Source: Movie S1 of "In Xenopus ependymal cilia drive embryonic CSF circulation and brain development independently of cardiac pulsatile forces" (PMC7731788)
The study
The authors use optical coherence tomography (OCT), a label-free cross-sectional imaging method, to follow the brain ventricles and cerebrospinal fluid (CSF) in living Xenopus tropicalis embryos and tadpoles, and test what cilia and the heart contribute to CSF flow.

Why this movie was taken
It is part of the basic description of unmanipulated animals, with no dye or injected beads. Grey level is the OCT signal; particles naturally suspended in the ventricular fluid serve as flow tracers. Views are mid-sagittal, dorsal up; in the bottom panel anterior is left. Rows from the top: stages 18, 32 and 39 (wide view left, boxed area enlarged right), then stage 46 (one wide panel). The stages are separate recordings shown together, so playback is not development. Stage 18 is around neural tube closure. FF1 to FF5 are the authors' region labels: telencephalic, diencephalic, mesencephalic, anterior and posterior rhombencephalic. Text and arrows were added by the authors and are not data. Scale bars 50 µm (stage 46: 100 µm). Frame interval not stated.

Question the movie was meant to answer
At each stage, is particle movement visible in the ventricular space, and if so, where and with what pattern?

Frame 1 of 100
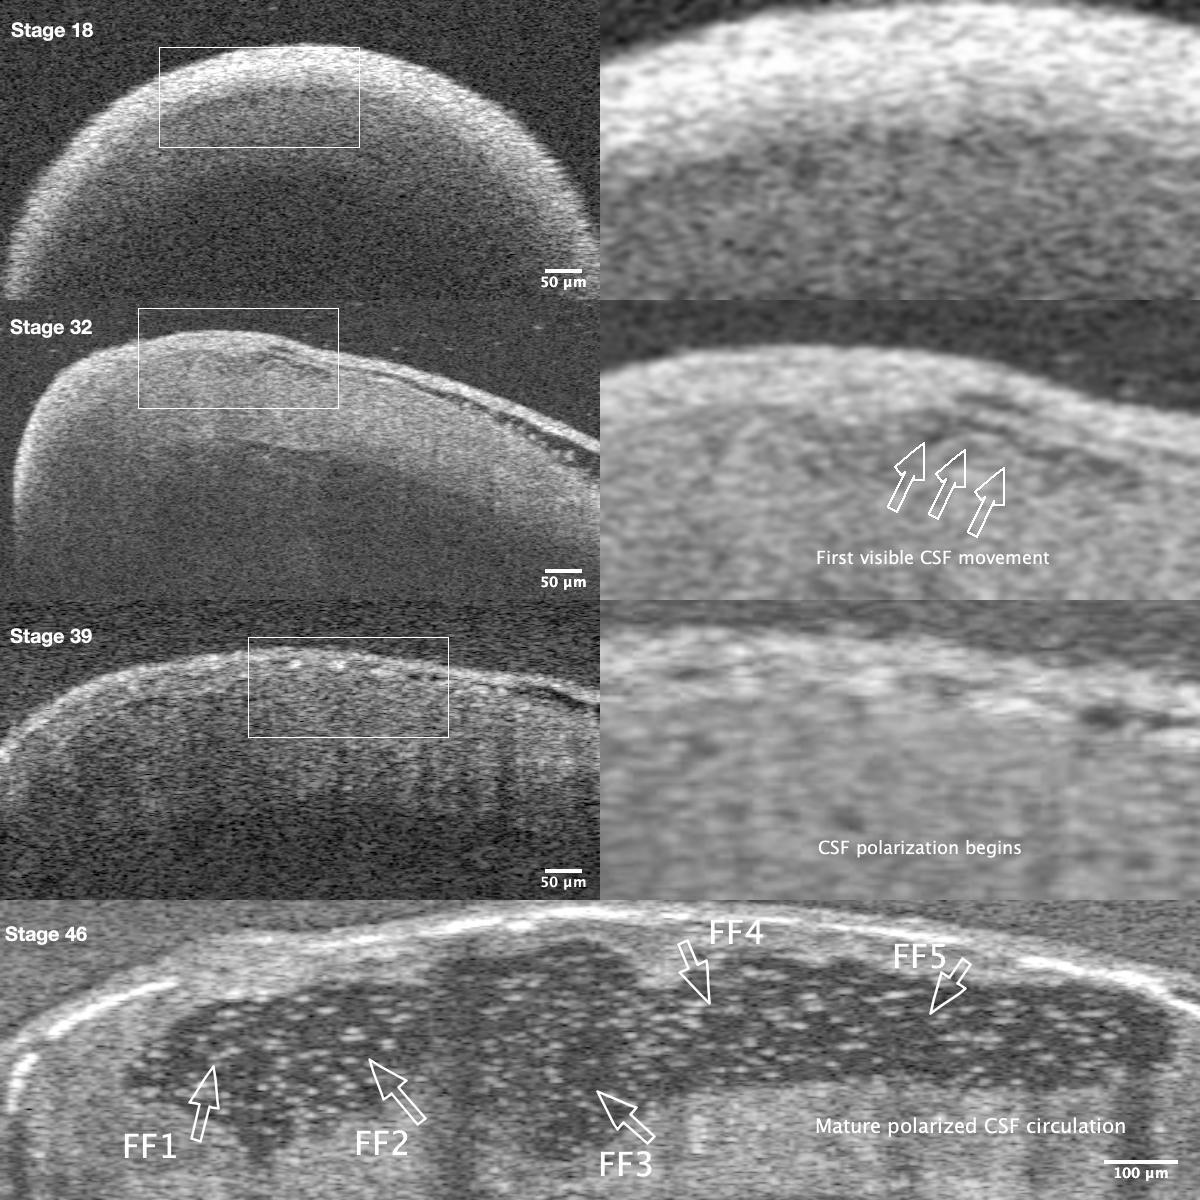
The brain ventricles are the fluid-filled lumen of the neural tube. Neuroepithelial cells line it and secrete fluid into it, and in older tadpoles many of these cells become ependymal cells whose motile cilia can push CSF along the walls; the heartbeat can also rock the fluid. This movie asks when the fluid starts to move in unmanipulated animals, and whether it then drifts, pulses or circulates, using its own suspended particles as tracers.

The four animals show very different lumens. At stage 18 the dorsal tissue is a continuous, strongly scattering layer with no resolvable cavity, as expected when the neural tube is only just closing. By stage 32 a thin, weakly scattering cleft lies under the dorsal surface at the authors' arrows. It may be only the edge of the early ventricle: in the study's stage 30 embryo, injected beads occupy a broad space beneath the roof that was not dark before injection, so a young lumen need not look empty. The stage 39 animal also shows only narrow dark spaces beneath its surface. At stage 46 the ventricle is one connected chamber from telencephalon to posterior hindbrain, pinched from above between FF3 and FF4, probably near the midbrain–hindbrain boundary. Abundant particles, perhaps cell debris or lipid, fill all five regions, so the fluid is well seeded. A single frame cannot yet show whether any of it flows.

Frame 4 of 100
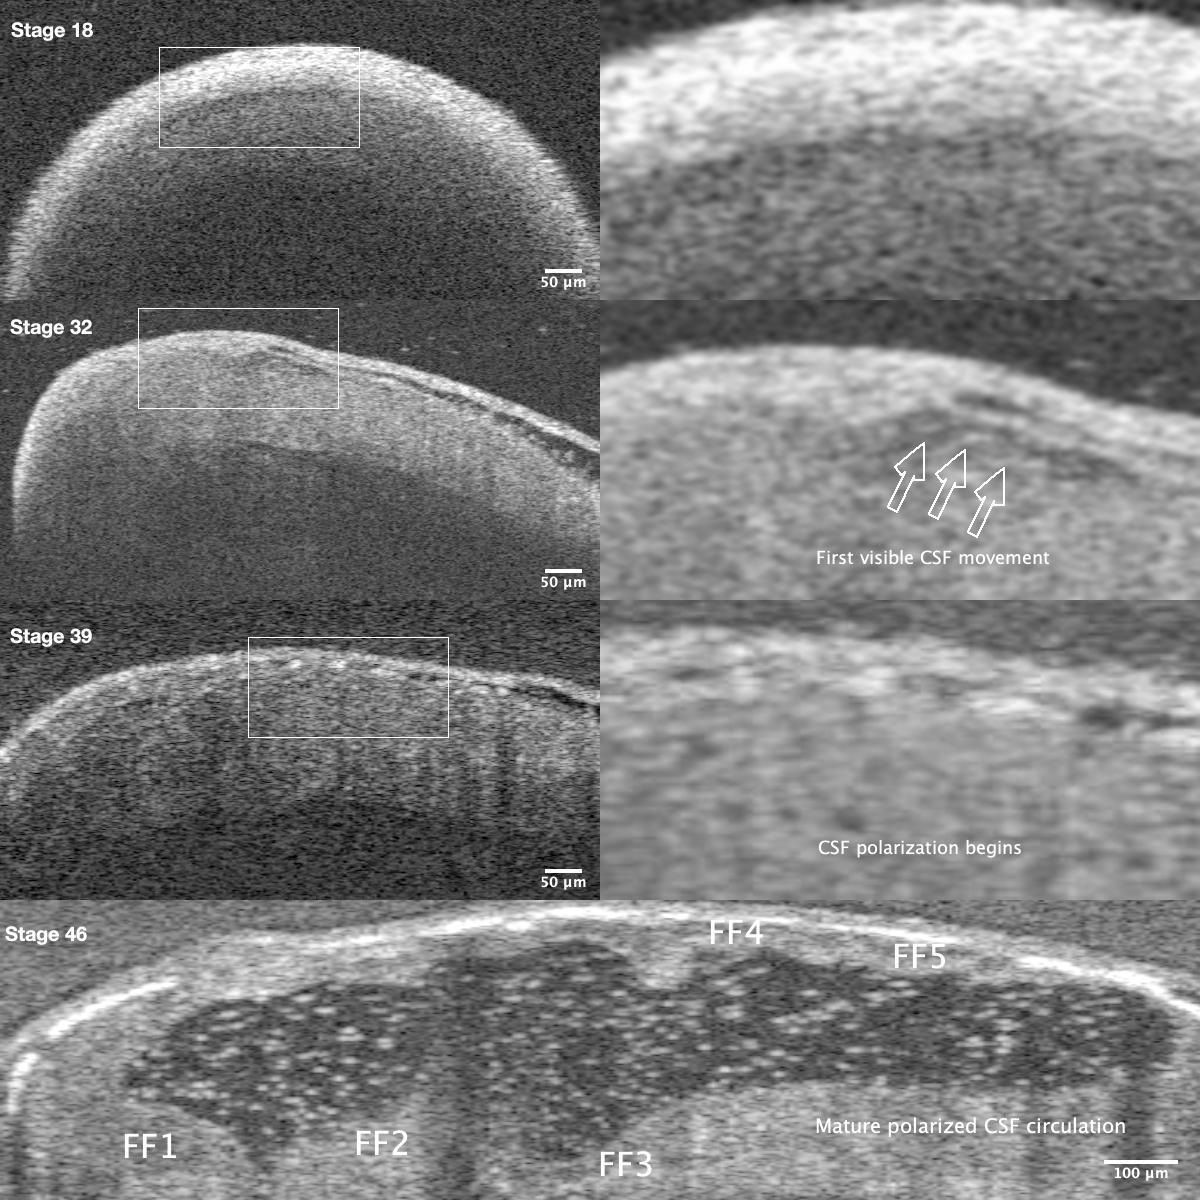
In the stage 46 tadpole the CSF is flowing, and in the hindbrain its direction can be read. Particles in FF4 and FF5 run headward beneath the roof at about 11 µm per frame and return tailward over the floor at about 7 µm per frame, while the ventricular walls and the dorsal pinch stay put. A twitch of the whole animal would have carried tissue and particles together, and would not send roof and floor fluid in opposite directions. Beating cilia on the lining are the likely drive, because cilia can push fluid along a wall without moving the wall; these few frames do not exclude a cardiac share. The midbrain and forebrain particles shift much less per frame, so the fluid is driven hardest in the hindbrain.

In the stage 32 embryo the cleft at the arrows changes in grain without a traceable particle. Stage 18 shows no flow. In the enlarged stage 39 view the texture just beneath the roof creeps headward by a small fraction of a grain per frame while the skin stays still; over so few frames this is only a hint.

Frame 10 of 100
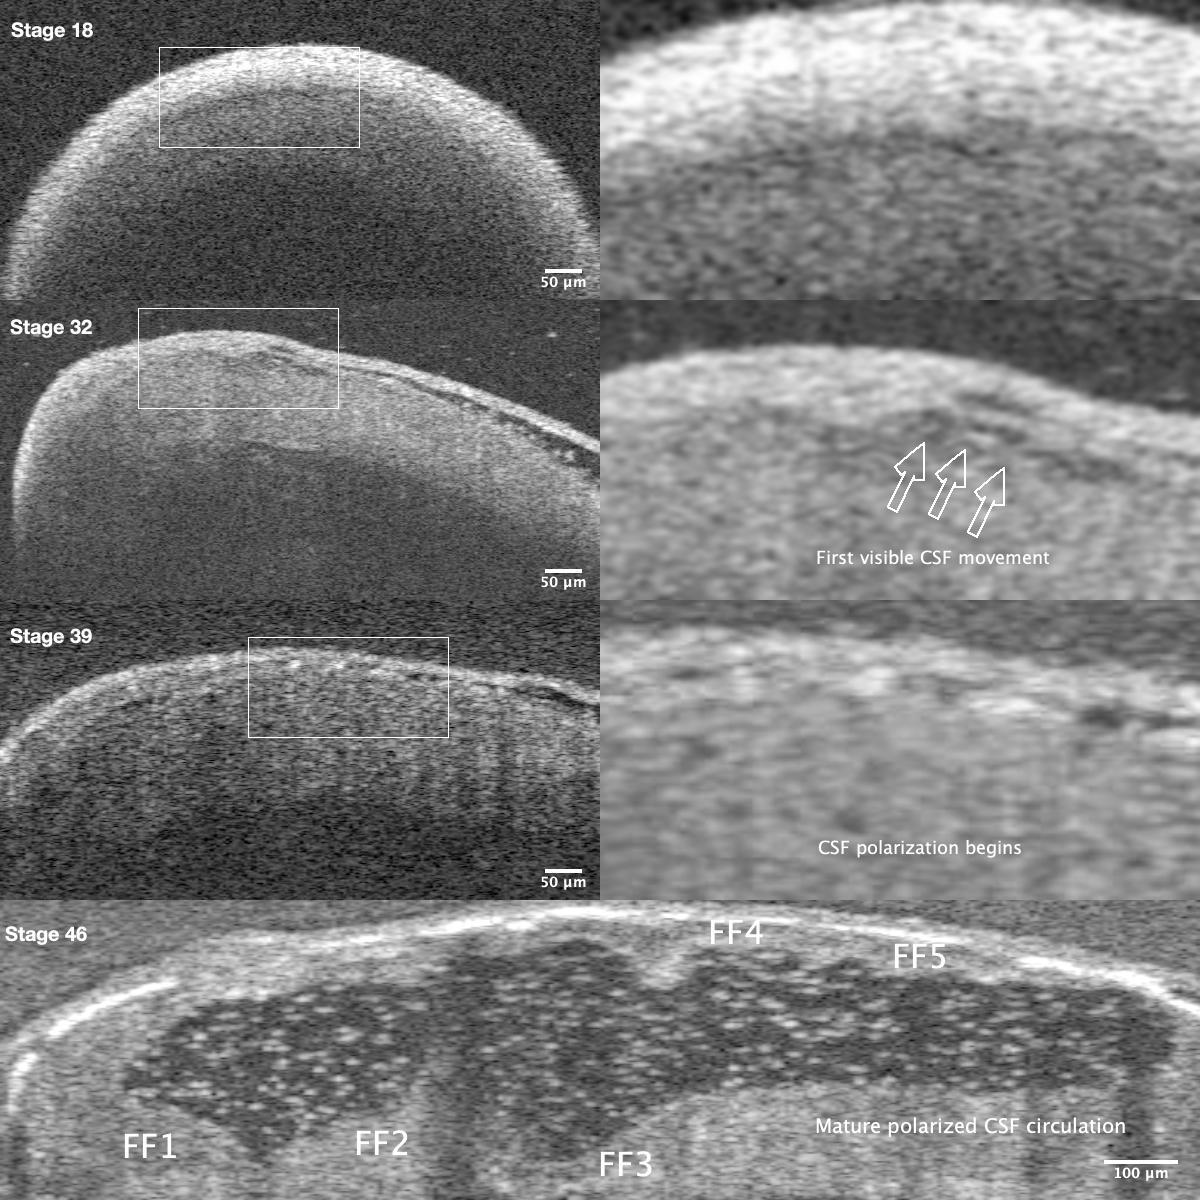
In the stage 46 tadpole the CSF recirculates. The hindbrain stream again runs headward under the roof (about 12 µm per frame) and tailward over the floor (about 8 µm per frame), so the two limbs form a closed loop. In the midbrain the deep stream of FF3 also moves tailward, more slowly, toward the hindbrain floor, while fluid under the midbrain roof creeps headward. Opposed streams of this kind are what a closed chamber needs, and they explain why particles gather at neither end and stay spread from roof to floor, although near-neutral buoyancy would help. Cilia could drive such loops without moving the walls, which hold their outline. Particles look fainter between FF2 and FF3 probably because overlying tissue shadows the beam.

The stage 32 cleft stays open, and its grain at the arrows varies without a particle that can be followed. At stage 39 the texture beneath the roof again creeps headward past stationary skin, which makes early fluid movement there more likely. Stage 18 shows only speckle flicker.

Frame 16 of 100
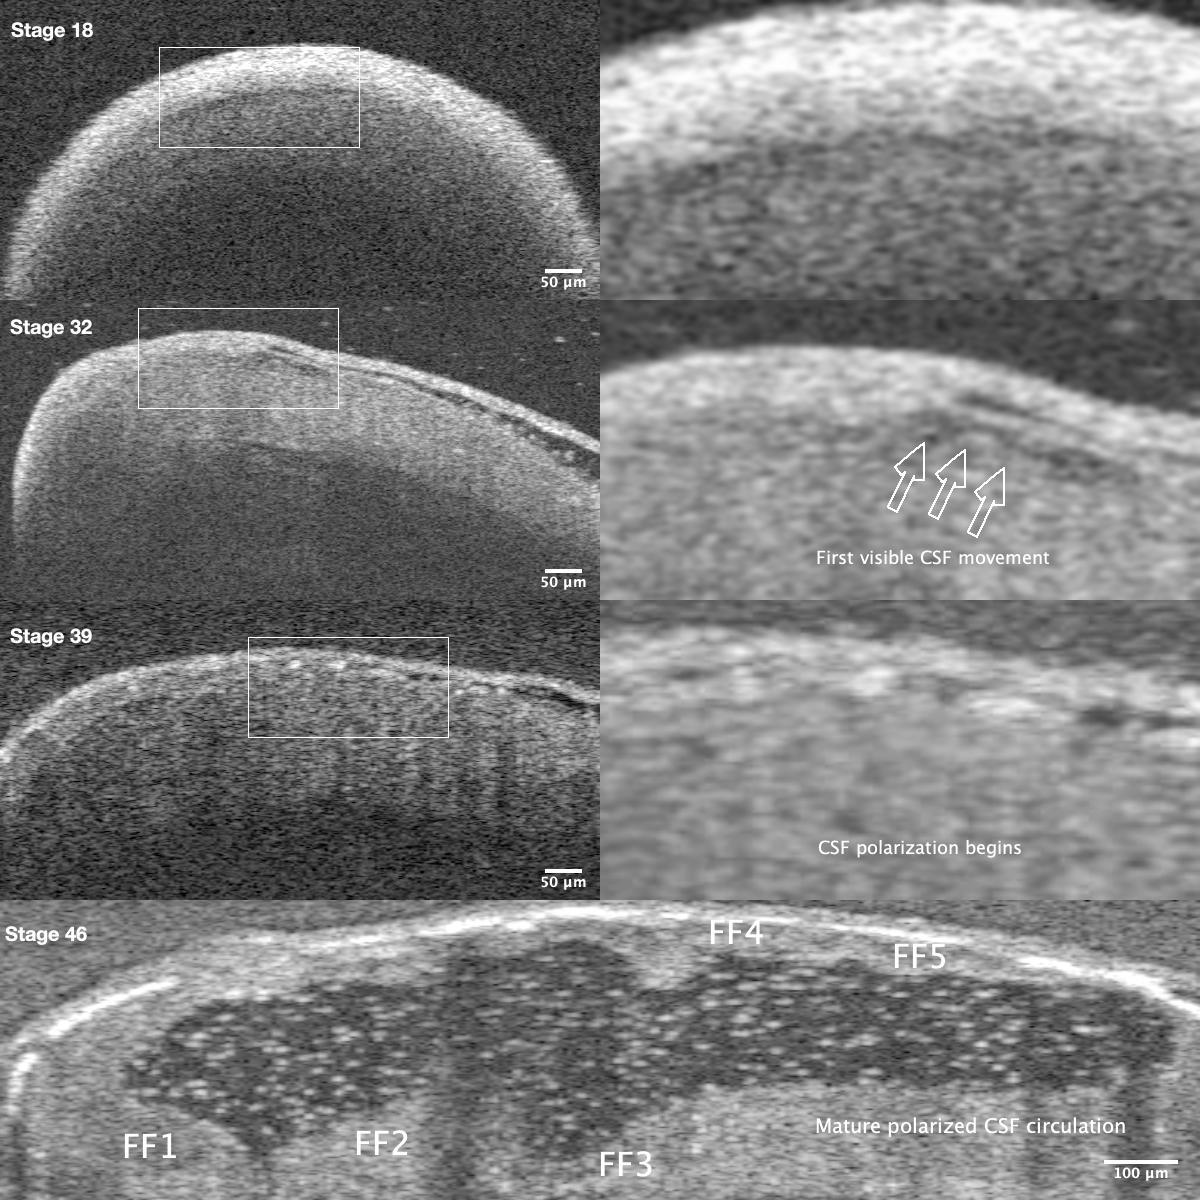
In the stage 46 tadpole the slower forebrain fluid is also moving along set paths. The CSF along the floor of FF1 moves headward by just under 1 µm per frame, and at the back of FF2 it is also carried headward, by about 1 µm per frame. The hindbrain still streams headward under the roof and tailward over the floor roughly ten times faster. Neighbouring regions therefore keep their own directions and speeds, as expected if cilia on each stretch of wall beat in their own orientation.

In the stage 32 embryo, what I called one cleft is better read as two thin slits separated by a scattering layer. The shallower one may separate skin from neural tube roof; the deeper one may be the roof edge of the early ventricle. Neither widens steadily. Outside this embryo, particles in the medium shift tailward beside the skin; in Xenopus, multiciliated epidermal cells beat with a tailward effective stroke (PMC4741028), a likely cause. That movement is not CSF, but it shows that moving particles are detectable in this recording.

At stage 39 the texture beneath the roof keeps creeping headward. Stage 18 shows no flow.

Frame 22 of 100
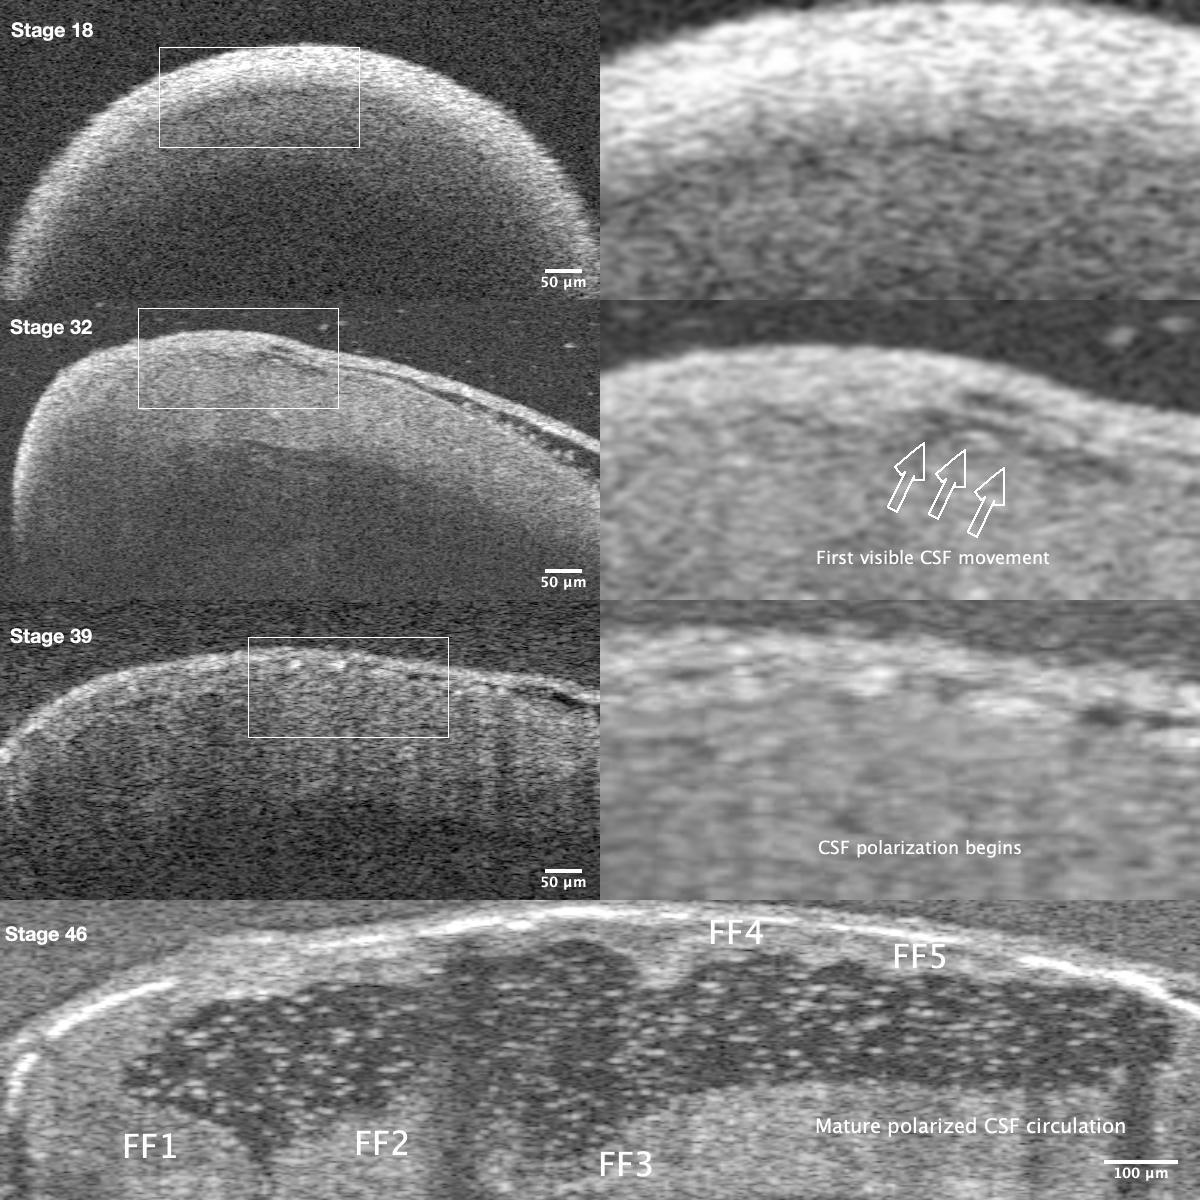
In the stage 32 embryo, the deeper slit carries a patch of stronger scattering near the arrow tips. It recurs in place over several frames while the slit on either side stays dark. A suspended particle in young CSF would be expected to shift, so walls lying close together or slowly changing tissue speckle explain it at least as well. Flow in the slit is possible but not shown.

The stage 46 CSF keeps the same circulation. Hindbrain fluid moves headward under the roof and tailward over the floor at about 8 µm per frame, the back of FF2 rises, and the floor of FF1 moves headward. The directions have not reversed since the start, so this is steady transport rather than a back-and-forth rocking of the fluid, which favours ciliary driving over a heartbeat-driven slosh.

At stage 39 the headward creep beneath the roof continues, and texture in the tailward half of the enlarged view rises toward the roof while the skin stays fixed. That looks like a slow turning flow rather than tissue drift. Stage 18 still shows no flow.

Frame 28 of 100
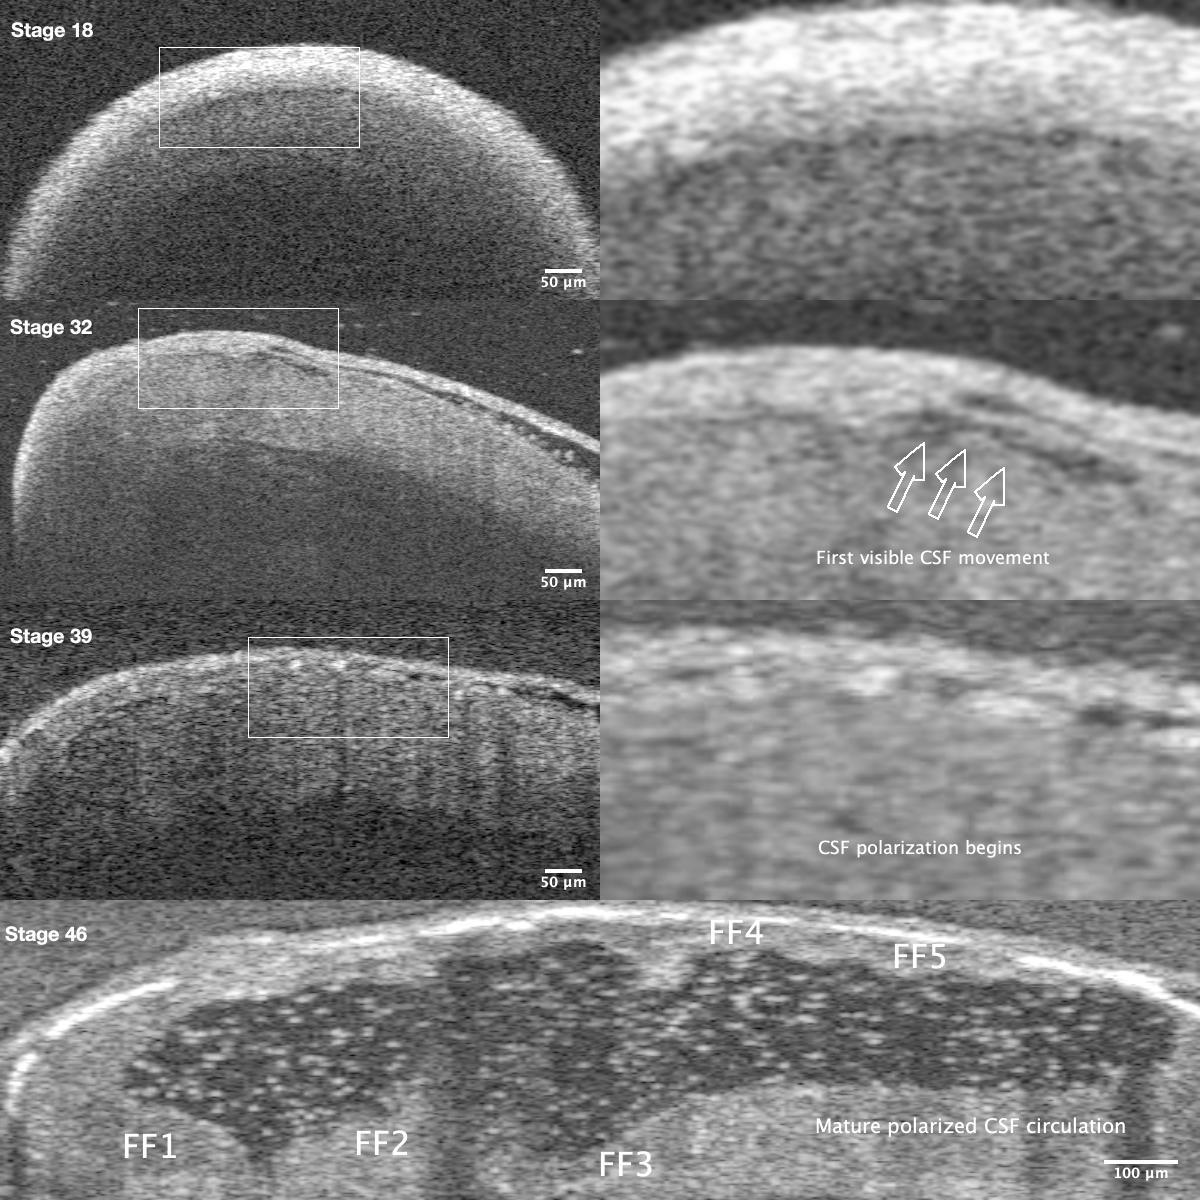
In the stage 32 embryo, the deeper slit has cleared. The scattering patch near the arrow tips fades where it was, and the slit ends darker and more continuous from the first arrow to beyond the last, while the skin outline stays still. This outlasts single-frame flicker, so something in or beside the slit probably changed, such as a scatterer leaving the imaging plane or touching walls separating. The patch does not travel along the slit, so directed flow is not shown there.

Outside the same embryo, particles in the medium drift steadily tailward, following the contour of the skin. Such drift fits flow driven by multiciliated epidermal cells and contrasts with the in-place fading inside.

The stage 46 CSF continues its loops: headward under the hindbrain roof at about 11 µm per frame, tailward over the hindbrain and midbrain floors, rising at the back of FF2. At stage 39 the texture beneath the roof moves headward and the tailward part of the view rises, again past stationary skin. Stage 18 shows no flow.

